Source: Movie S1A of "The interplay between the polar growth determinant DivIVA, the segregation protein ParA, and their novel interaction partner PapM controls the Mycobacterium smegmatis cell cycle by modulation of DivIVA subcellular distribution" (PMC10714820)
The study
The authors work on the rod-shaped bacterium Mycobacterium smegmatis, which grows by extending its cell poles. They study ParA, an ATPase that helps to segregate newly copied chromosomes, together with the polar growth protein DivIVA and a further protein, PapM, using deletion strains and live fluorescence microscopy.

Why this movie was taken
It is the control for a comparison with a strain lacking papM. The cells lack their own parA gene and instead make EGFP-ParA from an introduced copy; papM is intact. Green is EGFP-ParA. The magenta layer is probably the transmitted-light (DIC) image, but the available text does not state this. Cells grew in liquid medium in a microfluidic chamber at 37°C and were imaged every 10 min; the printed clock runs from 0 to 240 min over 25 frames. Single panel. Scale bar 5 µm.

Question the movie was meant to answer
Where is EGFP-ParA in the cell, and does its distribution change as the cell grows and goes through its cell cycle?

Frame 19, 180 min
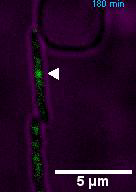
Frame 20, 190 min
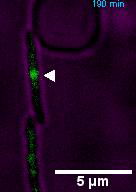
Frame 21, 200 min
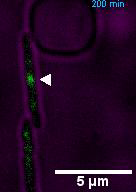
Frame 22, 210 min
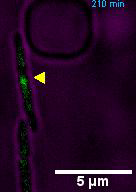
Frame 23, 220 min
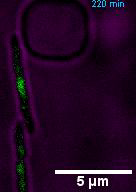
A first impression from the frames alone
ParA changes from end-to-end shuttling to about an hour of midcell retention, then leaves within about 10 min. Seen: after switches between halves at 50, 70, 80, 110 and 120 min and scattered patches at 160 min, ParA forms one central concentration that persists in seven samples (170 to 230 min) and is largely gone at 240 min. Weak ParA on the flanks keeps changing during this time, so the central pool is held while the rest stays mobile. Established: M. smegmatis ParA accumulates at midcell shortly before division. Inference: a binding site for ParA, such as DivIVA at a septum or a central origin complex, appears once per cycle and is lost abruptly. The abrupt release is the less expected part. It may mark septum completion, loss of the binding partner's affinity, or a ParA nucleotide switch.

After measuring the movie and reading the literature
ParA stays mid-cell for about an hour
In one growing mycobacterial cell, the chromosome-moving protein ParA first shifts irregularly along the cell, then is found at the middle in seven pictures in a row over an hour, and has left by the next picture; the paper already shows the mid-cell gathering, and the cause of the departure is untested.

The tests needed to explain this finding are missing: no DivIVA, ParB or septum label in the same cell, and no sampling faster than 10 min. What can be tested is where ParA is, and in one cell the described sequence is there.

ParA moves chromosome origins and, in mycobacteria, also binds the polar growth protein DivIVA. In the upper sister, ParA relocates irregularly from 50 to 160 min (mean consecutive correlation 0.26). It is then at midcell in 7 of 7 samples from 170 to 230 min (central quarter 52-75% of signal; correlation 0.87; permutation p=0.00013, window chosen after viewing). At 240 min the central share is 19% and the largest peak lies at 0.80 of length. The lower sister brightens in that frame, so exposure does not explain the change. 'Shuttling' overstates the early phase.

The hour-long hold is seen in 1 of 3 division events in this movie. At the first division the central share runs 0.40, 0.27, 0.54, 0.20 from 10 to 40 min, so ParA is low between two high samples. The lower sister shows only modest enrichment at its later septum site. In the delta-papM movie the marked cell drops from 0.57 to 0.24 in one interval, with a mild rise to 0.35 by 260 min; a neighbour may contribute and the hold itself could not be measured. In Fig S6B about 8 of 30 control cells show a clear lasting late band by eye. A long hold is thus visible in some cells, not shown for all.

The accumulation is not new. The authors mark it with arrowheads, print every frame in Fig S6A, average 30 cells in Fig 4A and place relocation at 60-70% of the cycle. The nearest other paper opened, PMC6007833, also saw ParA at midcell just before division, with ParB at subpolar sites.

The favoured explanation is recruitment to the future septum, perhaps through DivIVA, whose mid-cell signal lasts 69 min on average in a different strain. The authors already propose release as DivIVA matures. In this cell both tether and release trigger are inferred. No septum is visible at the focus through 240 min, while the sister's is.

The only part left unquantified by the paper is the dwell estimate, 60-80 min in one cell, and the loss within one interval. That loss is at the last frame, so return cannot be excluded. In the first division a similar fall followed the marked division, and Fig 4A shows ParA near new poles early in the next cycle; both speak against abrupt pre-septation release as the rule. The observation is real, and its main part is already in the source paper.

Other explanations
1. ParA on a central nucleoid or origin/ParB complex (about 20%). For: ParA binds nucleoid; focus precedes any visible septum. Against: ParB foci are at symmetric subpolar sites when ParA gathers at midcell.
2. Chance repeated sampling of a mobile patch (under 5%). Against: 7 of 7 samples, permutation p=0.00013, correlations 0.87 versus 0.26. A focus leaving and returning between samples is not excluded, and the first division shows a gap of this kind at 20 min.
3. Imaging artefact for the 240-min loss (about 10%). Against: sister brightens, brightfield sharp, remaining signal shifts to 0.80. Clipping and the edge may exaggerate it.
4. Temporary excursion with later return (about 30%; overlaps with the explanations above). For: first-division gap at 20 min. The movie ends at the loss, so it cannot be excluded.

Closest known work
Nearest: PMC10714820 (source, opened), same cell, same accumulation, kymographs and release model. Left over: only the single-cell dwell estimate (60-80 min, n=1) and the loss within one interval.
PMC6007833 (opened, passages): M. smegmatis ParA-mCherry/ParB-EGFP time-lapse; ParA gathers at midcell just before division, which becomes the new poles, with ParB subpolar. Different fusions; no dwell or abrupt loss seen in the passages read; ParA accumulates at new poles.
PMC7174722 (review, opened, passages): ParA-DivIVA binding competes with ParA-DNA binding; no midcell timing in passages read.
PMC9298525 (opened, passages): ParA-DivIVA interaction is genus-specific; no midcell kinetics in passages read.
PMC6315104 (abstract opening only): Rhodobacter, different organism.

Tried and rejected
Global exposure loss at 240 min: rejected, the sister brightens. Chance sampling: disfavoured by permutation, with a post hoc window. Visible septum as trigger: none seen at the focus by eye; brightfield core profile was too noisy to detect septa. First division as a repeat: measured with arrowheads masked, intermittent, came out against a continuous hold. Lower sister as a repeat: weak. Delta-papM profile: hand-drawn straight lines; 210-min line missed the cell and is discarded. Not run because unavailable: same-cell DivIVA, ParB or septum label, faster sampling, FRAP, binding mutant.

